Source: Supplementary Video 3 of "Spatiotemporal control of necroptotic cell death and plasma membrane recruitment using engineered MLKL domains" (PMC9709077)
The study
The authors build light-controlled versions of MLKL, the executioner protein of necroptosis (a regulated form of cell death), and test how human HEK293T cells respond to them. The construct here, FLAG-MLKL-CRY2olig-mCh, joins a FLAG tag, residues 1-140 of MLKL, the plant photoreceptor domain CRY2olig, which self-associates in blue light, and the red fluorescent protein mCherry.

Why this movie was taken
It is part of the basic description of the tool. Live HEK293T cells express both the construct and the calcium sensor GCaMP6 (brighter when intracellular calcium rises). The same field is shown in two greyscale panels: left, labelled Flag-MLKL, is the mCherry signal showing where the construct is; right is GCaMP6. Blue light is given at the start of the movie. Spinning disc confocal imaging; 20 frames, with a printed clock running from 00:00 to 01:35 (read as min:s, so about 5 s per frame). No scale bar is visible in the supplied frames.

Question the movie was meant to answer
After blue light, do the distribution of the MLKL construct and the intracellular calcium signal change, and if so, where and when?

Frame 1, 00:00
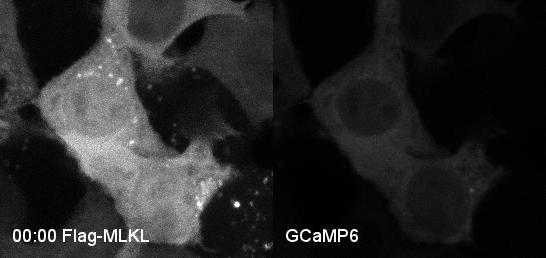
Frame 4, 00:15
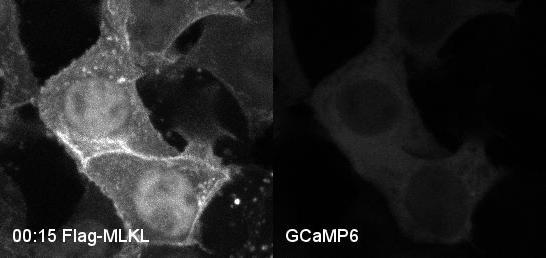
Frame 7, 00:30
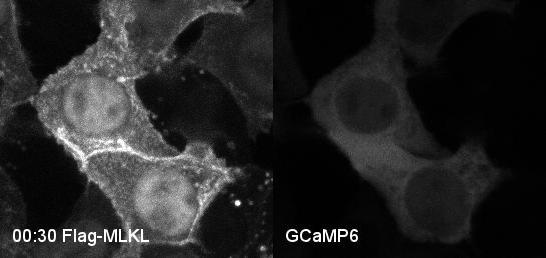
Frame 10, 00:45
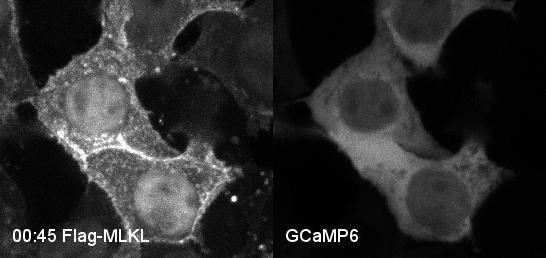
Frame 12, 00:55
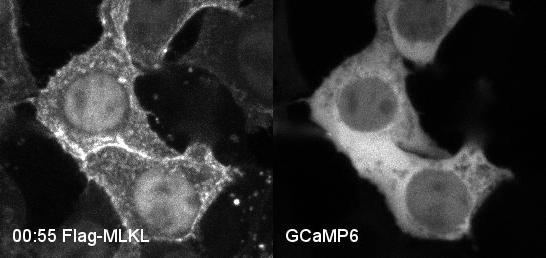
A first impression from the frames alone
A silent interval of about 15 s separates membrane arrival of MLKL from calcium rise. Seen: most visible recruitment is complete by 00:05, but GCaMP6 dims slightly until 00:15 and only recovers from 00:20, then accelerates without a spike or wave. GCaMP6 normally responds within about a second, so sensor delay alone is unlikely to explain this. Inference: membrane-bound clusters may need a slow second step (growth, insertion or rearrangement) before they leak, or pumps may hide a small early leak until it exceeds their capacity. That this fragment acts at all is notable, since an untagged residue 1-154 fragment was reported not to kill HEK293T cells; forced clustering may bypass that restraint.

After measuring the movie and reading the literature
MLKL reaches membrane seconds before calcium visibly rises
In 2 of 3 responding cells the calcium sensor rises visibly only about 20 seconds after light although the cell-killing protein MLKL has largely left the cytoplasm by 5 seconds, a lag the source paper already plots and whose cause this movie cannot settle.

No test available here can identify the cause: the movie has no current recording, fast sampling or calcium-insensitive reference. What follows separates what is seen from what is inferred.

Seen. Blue light makes this MLKL fragment leave the cytosol mainly within the first 5 s frame (lower cell 146 to 103.5). In 2 of 3 responding cells GCaMP6 first dims, reaching its minimum at 10-15 s, then passes 1.1 times that minimum at 18-21 s and half-maximum near 42-48 s. Drift and saturation do not explain this.

Three counts speak against the finding as written. The third responder starts to brighten at about 10-14 s. Recruitment is not complete at 5 s: membrane signal and granularity keep rising through the calcium rise. The lower cell's left end leads its right end by about 7 s, so the rise is not uniform.

The dip is not proof of calcium silence. The one non-responding cell dims as much. Normalising to that single dim cell removes the drop below baseline, but in the strong expressers the corrected trace still does not climb between 5 and 20 s, which counts against a visible early leak.

Modelling is mixed. Influx that simply follows MLKL arrival loses to arrival plus a lag in 15 of 18 fits and 14 of 16. Influx that follows measured cluster granularity, without any added lag, beats arrival-plus-lag in 12 of 16, ties in 1 and loses in 3; other membrane measures do less well. These drivers were chosen after the fact, and shape change may contribute to granularity.

The source paper plots this. Fig 2C gives t1/2 2.6 s; Fig 2F shows calcium flat to about 20 s, n=6. Fig S3 (n=8) and all 4 conditions of Fig S5 show little or no calcium signal change at 15 s. Fig 3E (n=5, other construct and illumination) instead rises from the first seconds. SsrA-MLKL reaches the membrane without a calcium rise, so arrival and leak are separable. No passage found interprets the gap. LiPOP1 showed the same order of events earlier, and the activity of residues 1-140 is not surprising.

Inferred. Most likely (about 50%) leak grows with clustering and its start is hidden by dimming and a steep sensor; about 30% a discrete slow step; about 12% buffering or host channels. Sub-second imaging with current recording would decide. The observation is partly right, already in print, and its mechanism is open.

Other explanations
B (about 30%): a discrete slow step (insertion or rearrangement) between arrival and leak. For: lag beats arrival-only in most fits; Fig 2F, S3, S5 dark or flat at 15 s; SsrA-MLKL reaches the membrane without GCaMP or FM1-43 rise. Against: Fig 3E; cell above starts at about 10-14 s; no added lag is needed in 12 of 16 fits when cluster growth drives influx. SsrA shows arrival and leak are separable, not that FLAG-MLKL pauses. Explanation A shares the 'growth' option of the first reader; B is the narrower insertion or rearrangement reading.

C (about 12%): early entry is buffered or pumped until overwhelmed, or host channels produce the acceleration. For: calcium-entry modulators protect cells in the screen. Against: 2-APB and MRS1845 cells still light up by 180 s (one example image each, Fig S5). Onset timing under pump or channel block untested.

D (about 3%): purinergic signalling. Against: rise persists in apyrase, n=8 (Fig S3).

E (about 2%): light or CRY2olig alone. Against: SsrA-MLKL-CRY2olig-mCh gives no GCaMP rise (Fig 6E,F); CRY2olig-mCh gives 2% permeable cells. No CRY2olig-alone GCaMP control was seen.

Other or a mixture: about 3%.

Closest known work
Nearest: PMC9709077 (source, opened) plots recruitment and the delayed calcium; left as new is only the interpretation of the gap, which this movie does not prove.
PMC8438606 (opened): LiPOP1 in HeLa, membrane t1/2 12.8 s, calcium half-time 9.7 min. Same order of events, 2021; slower and sampled at 30 s.
PMC7305196 (opened): endogenous MLKL accumulates in membrane hotspots until a lytic threshold, over hours; same idea as explanation A on another timescale.
PMC11967802 (opened, passages): optoMLKL membrane hotspots; no seconds-scale calcium lag in the passages read.
PMC4725247 (opened): residues 1-154 do not kill HEK293T, 1-125 can; the source reports MLKL 1-140-EGFP without CRY2 already kills, so activity of 1-140 is not surprising.
PMC4575167 (opened): GCaMP green-to-red photoconversion; took 2 min or more in HEK293, so weak support for dimming in 10 s.
PMC4823331 (not opened, search abstract): pneumolysin prepore-to-pore transition.
Source reference 11 (chemically dimerised MLKL and calcium) not read; the id tried, PMC5511517, was from memory and not available.

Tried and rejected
Drift: within about 1 px. Saturation: absent in the window. Focus or whole-field change: mCherry nuclei stay within a few percent, but a 488 nm output drop is not excluded. Arrival-only no-lag influx: disfavoured in 15 of 18 and 14 of 16 fits. Fixed lag: not required in 12 of 16 when granularity drives influx. Bleach normalisation: rests on one dim cell, and shows no climb at 5-20 s in the strong expressers. Expression-dependent lag: the cell above has less MLKL but the earliest first rise, so no simple dose relation in 3 cells. Movies 5 and 9: no calcium sensor.

